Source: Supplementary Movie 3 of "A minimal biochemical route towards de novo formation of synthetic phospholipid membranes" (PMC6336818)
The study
The authors work with synthetic, cell-free lipid vesicles and a soluble mycobacterial enzyme, FadD10, which uses ATP to convert fatty acids into fatty acyl adenylates. These are meant to react with amine-functionalized lysolipids (single-chain lipids), and the authors test whether this chemistry can be used to make phospholipids.

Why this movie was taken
It is one of the microfluidic feeding experiments. Giant vesicles made of a synthetic phospholipid (phospholipid 3), prepared with FadD10 and ATP inside, are trapped in a chamber at 37 °C. Precursor solution (lysolipid 4, sodium dodecanoate, ATP, MgCl2 in HEPES buffer) flows in the main channel and reaches the chamber by diffusion; flow starts just after the first image. Osmolarities were matched beforehand. No living cells are present. Single panel, spinning disk confocal, Texas Red channel only: Texas Red DHPE labels membrane lipid. Grey levels are on a logarithmic scale to make internal membranes visible. Frames are 5 min apart; printed clock (h:min) runs 00:00 to 12:10. Yellow scale bar 10 µm.

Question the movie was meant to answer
What happens, if anything, to the size, shape, number and internal membranes of the vesicles while precursors are supplied, and when?

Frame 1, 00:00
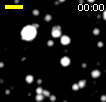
The system is a set of cell-free giant vesicles whose membranes are made of phospholipid 3, with FadD10 and ATP enclosed inside. FadD10 should use ATP to turn dodecanoate into dodecanoyl adenylate, a reactive intermediate that can acylate the amine of lysolipid 4. This would join a second chain to the lysolipid, giving a bilayer-forming phospholipid and releasing AMP. The single-chain precursors can enter membranes and probably cross them, whereas the enzyme should stay inside, so synthesis should be centred on the vesicles.

The experiment asks whether this chemistry can enlarge an existing membrane. New lipid adds area, but a larger sphere also needs water and solute to enter; otherwise the excess membrane should fold, tubulate or bud. Precursor insertion, osmotic swelling and fusion could also change size. No new Texas Red DHPE is supplied, so synthesis should dilute the label.

This is the baseline, before feeding. The vesicles are mostly round and separate, roughly 2–6 µm across with one near 9 µm, and some touch or carry small attached vesicles. Their round outlines suggest little excess membrane. Many look filled, but saturation and blur on the logarithmic scale hide the lumen, so internal membranes cannot be judged yet.

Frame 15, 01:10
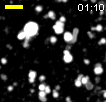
The vesicles are gaining membrane faster than volume, so the excess goes into outward buds and tubes rather than larger spheres. In the first 10 minutes only a nub on the largest vesicle edges outward; by 00:15–00:25 several others bulge, as precursors probably arrive by diffusion. The nub lengthens steadily into a lobe about 6 µm long by 01:05, then shortens and fattens at 01:10, while a thinner process grows beside it from about 00:30. A mid-sized neighbour grows a curved tube about 7 µm long. The parent bodies stay the same size or shrink slightly, which argues against simple osmotic swelling and suggests some contents move into the protrusions.

FadD10-driven phospholipid synthesis could supply this area, but lysolipid and dodecanoate inserting into the outer leaflet would also favour outward curvature; lysolipid alone makes other liposomes bud this way (PMC10598287). This movie cannot separate them. The tubes are dimmer than their parents, perhaps because they contain fewer bilayers. All vesicles brighten together in one step at 00:15, which points to focus or display since no dye is added, so newly visible specks need not be new vesicles.

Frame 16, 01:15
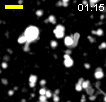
The most abrupt change is in a vesicle cluster, where a bright round vesicle about 3 µm across, touching its upper lobe at 01:10, is no longer separate by 01:15. That lobe is now broader and as bright as its neighbour. Fusion would pool the labelled membrane and explain both, but the small vesicle had already blended into the lobe at 01:05 and stood apart again at 01:10, so it is more likely rolling above or below the lobe on a loose attachment. Neither would make new membrane.

Elsewhere, growth is slow: the largest vesicle and its protrusions barely change. The curved tube beside the mid-sized vesicle now shows brighter edges and a dimmer core, suggesting a hollow, membrane-bounded extension. A thin, straight tubule also stretches about 6 µm from a vesicle near the lower right, probably a reoriented version of the curved strand seen earlier. The whole field shifted together, so vesicles newly in view at the top are not new.

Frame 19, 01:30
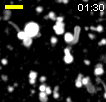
The largest vesicle is turning a thin extension into a rounded, hollow compartment. Its lower process is still a tube at 01:20, but by 01:25 a bulb replaces it, and by 01:30 this is about 4–5 µm across with a bright rim and dimmer core. A sphere of that size needs more membrane and more lumen than the visible tube held, so lipid and water were supplied, from the parent or from outside; a bulb rotating into focus could look similar. The parent stays about 8 µm wide, with no shrinkage to show that it was the source, and its side lobe looks rounder. At 01:30 a thin tubule also reaches from that lobe toward a dim vesicle; its sudden appearance could be rapid extrusion or drift into the focal plane.

The mid-sized vesicle's tube lengthens and straightens to nearly 10 µm, consistent with continuing area supply.

The small bright vesicle stands clear atop the cluster again at 01:20, so it had not fused with the lobe at 01:15.

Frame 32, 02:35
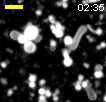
The vesicles keep growing through their outgrowths, and enclosed volume now rises along with membrane area. The bulb below the largest vesicle widens steadily from about 5 to 7 µm, making focus drift a poor explanation for it. The parent stays near 8 µm; supplying that volume would have visibly shrunk it, so water has probably entered from outside. Fatty acid or lysolipid could make the bilayer leakier.

Tube-to-sphere conversion seems to repeat on the side lobe. It carries one thin tubule until 01:40 and two side by side at 01:45 and 01:50; by 01:55 both are gone and a dim hollow bud sits in their place, growing to about 5 µm. A nub on the far side becomes a rimmed, apparently divided compartment. The mid-sized vesicle's tube reaches about 14 µm without its parent shrinking, and smaller vesicles extend dim buds too.

Such widespread area gain fits phospholipid synthesis. However, the saturated parents may be multilamellar and unpacking stored membrane, and precursor insertion remains possible.

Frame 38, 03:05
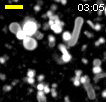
The vesicles go on adding membrane and volume, mostly in compartments that are already rounded. The bulb below the largest vesicle widens gradually from about 7 to 8 µm, now matching its parent, which does not shrink. If it is spherical, its surface has grown by about a third and its volume by half, so both lipid and water are still being supplied. The side lobe's bud expands from about 5 to 6 µm, while the far-side compartment stays small and divided.

The long tube, by contrast, gains little length but seems to thicken slightly, perhaps as water entry begins to inflate it. Its sharp edges support a hollow, flexible membrane cylinder that pivots about its base, its tip blurring when it leaves the focal plane. A neighbour's thin tubule meets the tip at 02:45 and 03:00 but separates each time, so contact alone does not cause fusion.

The tubule at the right edge probably swung into view, as did the dim bulge beside the necked vesicle at 03:05.

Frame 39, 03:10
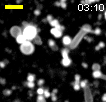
The vesicles show little new growth in these five minutes; instead, their flexible outgrowths pivot, probably through thermal motion or weak flow. The long tube swings about its base toward its neighbour while staying about 16 µm long, so membrane area changes little over this step. The neighbour's thin tubule now lies across the tube near its tip. Their signals appear to add in a bright band, and the tubule seems to protrude slightly on the far side, which favours one passing over or under the other rather than fusing. A septum or constriction in the tube is less likely, but later separation would settle it. The dimmer, blurred tip probably tilts out of focus.

The bulb below the largest vesicle also shifts around its parent but stays near 8 µm, so its connection must be compliant. The far-side compartment no longer looks divided, suggesting the earlier partition was partly overlapping membranes. The dim bulge beside the necked vesicle has gone, supporting drift rather than budding.

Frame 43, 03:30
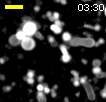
The long tube is inflating: it widens from about 3.5–4 to 4.5–5 µm while its visible length falls from about 16 to 14 µm. This shape change implies that water is entering faster than membrane is being added, which supports the earlier hint of swelling. A slight waist now separates the base from a rounded, sharply rimmed end, perhaps the start of a tube-to-sphere conversion. Tilt could hide some length at intermediate times, but would not readily explain the broadening. Its parent narrows only slightly, by far too little to supply this lumen, so the extra volume probably comes from outside.

By 03:15 the neighbour's tubule has separated from the tube and remains apart, ruling out lasting fusion and confirming overlap. The later bright patches at the tip probably come from overlap with a dim neighbouring structure, which is separate again at 03:30.

The side lobe's roughly 6 µm bud leaves the focal plane at 03:20 and returns on the lobe's other side, so it has pivoted rather than burst. The large bulb stays near 8 µm.

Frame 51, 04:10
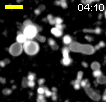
The vesicles keep adding membrane and water to their thin-walled outgrowths while the bright parents stay nearly constant. The bulb below the largest vesicle widens from about 8 to 8.5 µm, and the side lobe's bud grows from about 6 to 7 µm, tapering toward the lobe as if joined by a neck. Both show clearer rims around dimmer lumens. A bright patch beside the bulb's parent could be overlapping or internal membrane.

Smaller vesicles follow the same course: near the right edge, an elongated extension rounds into a compartment about 5 µm across, and a dim bud beside the lower-left pair gradually enlarges. Precursor insertion still cannot be separated from new phospholipid synthesis.

The long tube keeps its length of about 14 µm but fattens slightly, from about 5 to 5.5 µm, so water is still entering. Its waist persists without pinching off. The neighbour's tubule carries a faint, curving thread at its tip at 03:40, 03:45 and 03:55, probably a membrane tether finer than the tubule.

The small bright vesicle in the upper cluster moves between contacts and is separate again by 04:10, apparently without fusing. It may be held by an unseen tether.

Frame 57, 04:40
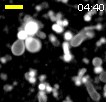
The vesicles still inflate their outgrowths slowly, but the largest changes here are pivoting. At 04:20 and 04:35 the long tube appears as a closed ring about 5 µm across, then as an elongated profile again by 04:40. It has not rounded into a sphere and re-extended; it most likely tilts steeply through the focal plane, giving a cross-section. That section shows one membrane outline around a dim lumen, so the tube is hollow, with no inner membranes resolved. Its end now meets the neighbour's tubule and a dim vesicle, but overlap is likelier than fusion, as before.

Growth is modest. The side lobe's bud has a teardrop profile about 7.5 by 8.5 µm, its taper supporting a neck to the lobe, while the large bulb approaches 9 µm. The lower-right tube also appears longer and wider toward its tip, though it swings too. The parents remain unchanged, consistent with continued lipid and water supply.

The bright, tailed vesicle at the upper right drifted in from 04:30; it did not form here.

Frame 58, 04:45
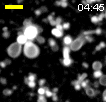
The vesicles add little membrane or volume in these five minutes; their flexible outgrowths mainly pivot. The lower-right tube, about 12 µm long at 04:40, now appears as a ring roughly 4.5–5 µm across around a dark lumen. Since the ring is about as wide as the tube was, and retraction to a small sphere would require rapid loss of membrane and contents, the tube has most likely tilted through the focal plane. This second cross-section again suggests a hollow extension, with no internal membranes resolved.

The long tube shows a sharp rounded end, but its far part fades, so its apparent shortening is probably also tilt. The side lobe's bud swings outward while keeping its size and tapered neck, and the large bulb stays near 9 µm. The bulb now tapers toward the bright patch at its parent, which suggests that the patch marks membrane at the junction, though overlap remains possible. The parents do not change.

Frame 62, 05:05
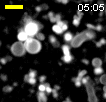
The two long outgrowths are pivoting rather than changing shape, which confirms that their ring-like views were cross-sections. The lower-right tube is again at least 12 µm long and about 5 µm wide by 04:50, and its tip later leaves the field. The long tube shows its full profile at 04:50, shortens to a closed section with a faint tail at 05:00, then returns to about 14 µm. The bright patch at its tip lies over a dim neighbour that is separate at 04:50 and 05:00, so the two have not fused.

The side lobe's bud changes from a stretched teardrop at 04:50 to a nearly round compartment about 8 µm across, now touching the large bulb. Water entry may be filling it out, though its tapered neck could also have turned out of focus. The bulb stays near 9 µm.

At 04:50 a faint thread reaches from the small mobile vesicle toward the neighbour's tubule. It could be the suspected tether, but it does not stay in view.

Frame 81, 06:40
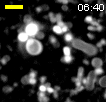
The vesicles keep adding membrane to their outgrowths, most clearly in the side lobe's bud, which stretches from a rounded compartment into a sac. About 9 µm long and 7.5–8 µm wide around 05:00, it is already elongated at 05:30 and reaches about 12.5 by 6.5 µm at 06:20. Tilt cannot make a true sac narrower than its own width, so the narrowing is a real shape change: membrane is again rising faster than volume. By 06:40 only haze remains, most likely because the bud has pivoted out of focus, as before.

The rounded compartment near the right edge widens from about 5.5 to 6 µm, while the dim bud beside the lower-left pair stays near 5 µm and the large bulb near 9 µm. The bright parents' saturated cores shrink slightly, as bleaching, label dilution or loss of stored membrane would each produce.

The long tube, about 15–16 by 5.5 µm, alternates between ring-like and full views. Its bright tip patch is gone, confirming overlap. The lower-right tube looks shorter, about 10 µm, and repeatedly waisted from 05:35. It may be starting to pearl, though reorientation could explain the shortening. Neither tube shows resolved internal membranes.

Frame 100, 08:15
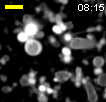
The vesicles enlarge their hollow outgrowths only slowly now, and the gain is in the smaller ones. The bud beside the lower-left pair grows from about 5 to 5.5–6 µm, the right-edge compartment gains a few tenths of a micrometre, and the long tube broadens from about 5.5 to 6 µm while still pivoting. The large bulb barely widens, staying near 9.5 µm. The bright parents' cores keep shrinking slightly, so they may be giving up stored bilayers as well as bleaching, alongside any lipid supplied from outside. The necked vesicle also changes: its former neck becomes a short, thick, bright lobe while its round body shrinks and dims, so the membrane is redistributed within it. No internal membranes are resolved in the clearer lumens.

The lower-right tube extends again by 08:15 as a smooth cylinder at least 12 µm long, so its earlier shortening and waists reflected bending or tilt rather than pearling.

The neighbour's tubule carries a faint thread again from 07:30, pointing first toward the upper cluster and later toward the long tube's parent. It is probably a thin, flexible tether. The small bright vesicle moves around without evident fusion, and the hollow compartment that appears at 08:10–08:15 most likely drifted in.

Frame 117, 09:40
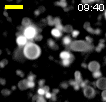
The vesicles now gain little membrane or volume, suggesting that growth has slowed under continued feeding, perhaps because ATP, enzyme activity or water entry is limiting. The large bulb stays near 9.5–10 µm, while the right-edge compartment widens only slightly, by a few tenths of a micrometre to just under 7 µm. The bright parents fade and shrink a little further, and the clearer lumens still show no resolved internal membranes.

Flexible outgrowths make the larger movements. The long tube shows a section at 08:45, a waisted profile about 15–17 µm long at 09:00, then a smooth cylinder, so the waist is not progressive pinching. The lower-right tube ends as a ring about 6 µm across, wider than its earlier section. Tilt is likely, but rounding is possible. Thin, beaded tubules swing in and out of focus beside the largest vesicle, clearest at 08:40, 09:10 and 09:30. Haze beside the side lobe may be its pivoted bud.

The necked vesicle's dim bulge reappears on alternating sides, so it is probably attached. The small bright vesicle repeatedly leaves and revisits the cluster without fusing; faint threads toward the neighbour's tubule at 09:00 and 09:10 support a tether. The drifting hollow compartment is gone by 08:40.

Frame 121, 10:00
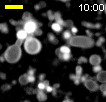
The side lobe's bud has survived as a large, hollow compartment still joined to its parent, confirming that the nearby haze was the bud out of focus. It returns between 09:45 and 09:50, then swings outward on a neck about 3 µm wide. Its body is now roughly 9 by 10 µm, compared with the 12.5 by 6.5 µm sac at 06:20. If both views are near full sections, its volume has risen by roughly a quarter while its area rose less, so water has filled the sac into a flask, leaving a neck where it joins the lobe. Water could have come from outside; lipid could come through the neck, from synthesis or from inserted precursors. This growth happened out of view, so the slowdown elsewhere may not be general.

Elsewhere, pivoting dominates. The long tube shows a section at 09:55, then returns to about 13 by 6.5 µm; its neighbour's tubule overlaps and separates without fusing. The lower-right ring lengthens only into a short oval, so both tilt and rounding remain possible. The large bulb is unchanged, and the lumens show no resolved internal membranes.

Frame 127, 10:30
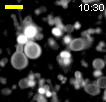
The vesicles add no measurable membrane or volume in these 30 minutes, so any lipid or water entry is now slow compared with the first hours. The large bulb stays near 9.5–10 µm, the right-edge compartment near 6.5 µm, and the bright parents are unchanged within error.

The side lobe's bud holds its size while its profile goes from a tapered pear to a near-sphere about 9.5 µm across, on a sharper neck roughly 3.5 µm wide. The neck's paired walls suggest an open tube still linking both lumens. Reorientation could explain much of this, since the bud blurs between 10:15 and 10:25.

The long tube alternates within minutes between a full profile about 14 by 6.5 µm and a ring with a hazy tail. The haze is its out-of-focus remainder, so the ring's inner arc is not a septum. The lower-right outgrowth shows only rings and short ovals.

Beyond the largest vesicle, one of the thin, beaded tubules swings outward, and a fainter one joins it at 10:30, most likely by entering focus.

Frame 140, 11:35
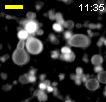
The vesicles have nearly stopped gaining membrane, and the remaining shape change looks like slow filling. The long tube becomes a blunt sac: its full profile, about 14 by 6.5 µm before, is near 12 by 7.5 µm at 11:00, 11:25 and 11:35. Those dimensions give almost the same surface with slightly more volume, as expected if water enters without much new lipid. The lower-right outgrowth has shown no long profile since 09:35 and its sections widen from about 6 to 7 µm, so it too has probably rounded. The large bulb (9.5–10 µm) and right-edge compartment (6.5 µm) hold steady, so this is not uniform swelling.

The side lobe's bud stays near 9.5 µm on its neck. An hour of pivoting without pinching off suggests a stable connection; division would need a constriction not seen here.

The small bright vesicle overlaps a dim cluster compartment at 11:00 and is gone by 11:05. That compartment remains dim, so the vesicle probably left focus rather than fused. The neighbour's tubule now ends in a round, hollow bead, as if pearling. From 10:55 a small compartment on top of the largest vesicle shows a lasting line down its middle: two abutting buds, or a true inner membrane.

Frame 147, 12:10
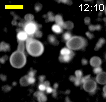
The vesicles end the movie with little net growth over these 35 minutes, and their outgrowths pivot rather than divide. The large bulb holds just under 10 µm and the right-edge compartment near 6.5 µm. The side lobe's bud blurs around 11:50–12:00, then returns as a 9 µm sphere on the same 3.5 µm neck, which supports a lasting connection. The long tube shows a full sac at 11:50, a short section at 12:00 and a sac near 8 µm wide at 12:05, so it is tilting while still rounding slowly.

Overall, growth came mainly in the first hours, first as buds and tubes, later as water-filled, thin-walled compartments. Only the small compartment on top of the largest vesicle keeps a dividing line that might be an inner membrane. Fission is never convincingly seen, so more visible compartments need not mean more vesicles. From about 03:00 the bright parents shrank and dimmed gradually, the largest from nearly 8 to 6.7 µm, so bleaching, label dilution and unpacked stored membrane all need considering. In the study's companion control, vesicles given an unreactive lysolipid made no such tubes or hollow compartments and lost most of their label, which favours acylation over precursor insertion; enzyme-free or ATP-free feeding would test FadD10 itself.

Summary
These cell-free vesicles enclose FadD10 and ATP. FadD10 should activate dodecanoate so that it acylates lysolipid 4, turning single-chain precursors into bilayer phospholipid. The vesicles start round and separate (00:00). A nub on the largest vesicle lengthens from the first frames, and from about 00:15–00:25 membrane area outpaces volume generally, so buds and tubes grow outward. By 01:30 one extension of the largest vesicle has become a hollow bulb, and by 03:05 a neighbour's tube reaches about 16 µm. Water then increasingly fills the outgrowths. The bulb widens from about 4–5 µm (01:30) to 8 µm (03:10) and 9–9.5 µm (07:00), then holds, while the long tube shortens and broadens from about 4 to 8 µm. The side lobe's bud stretches to about 12.5 by 6.5 µm (06:20) and returns as a 9 by 10 µm flask (09:50). Little net gain is measurable after 10:00. From about 03:00 the bright parents shrink and dim gradually, the largest from nearly 8 to 6.7 µm and the tube's parent from about 4.7 to 2.8 µm between bright edges. They may have contributed membrane, but the outgrowths gained far more lumen than the parents lost.

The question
The movie answers this largely. Shape and overall size clearly change: round vesicles at 00:00 carry buds and tubes by 03:05, and large thin-walled compartments by 12:10. The labelled footprint rises by about two thirds between 00:30 and 03:20 and is close to its plateau by 05:30. Visible compartments multiply, but necks persist (04:40, 12:10), drift and focus change, and no fission or fusion is convincing, so an increase in vesicle number is not shown. Internal membranes remain mostly unresolved: clearer outgrowths show none, saturation hides the parents' interiors, and only a small compartment on the largest vesicle keeps a dividing line (10:55–12:10), which could be two abutting buds. This movie alone does not show the cause. In the study's companion control (Supplementary Movie 7), vesicles given an unreactive lysolipid with the other precursors changed outline only modestly for hours, made no long tubes or hollow compartments, and lost most labelled membrane between about 05:00 and 06:00. Insertion of precursors is therefore unlikely to sustain this growth, though early budding could still owe something to it.

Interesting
First, parents shrink and dim while thin-walled outgrowths expand. They may be multilamellar reservoirs that unpack, as bilayers elsewhere swell from a lamellar store (PMC6510758), with bleaching or label dilution as alternatives. I am moderately confident in stored membrane. Verified unilamellar vesicles, bleaching controls and unsaturated total-dye measurements would test this.

Second, tubes appear before rounded sacs, and the side lobe's bud repeats the sequence, stretching by 06:20 and filling by 09:50. Membrane area seems to rise first and water entry to catch up. I am fairly confident of the sequence, less so of the cause. Fatty acid could make the bilayer leakier, or solute could accumulate inside. An encapsulated volume dye, external osmolarity steps and z-stacks would separate these.

Third, the side lobe's bud stays on a neck about 3–3.5 µm wide from 09:50 to 12:10. This suggests that growth alone does not drive division here. I am fairly confident that the connection persists, but less sure that it is open. Photobleaching a lumenal dye in the bud and watching for recovery would test continuity; adding an osmotic or curvature-inducing stimulus would test whether the neck can close.

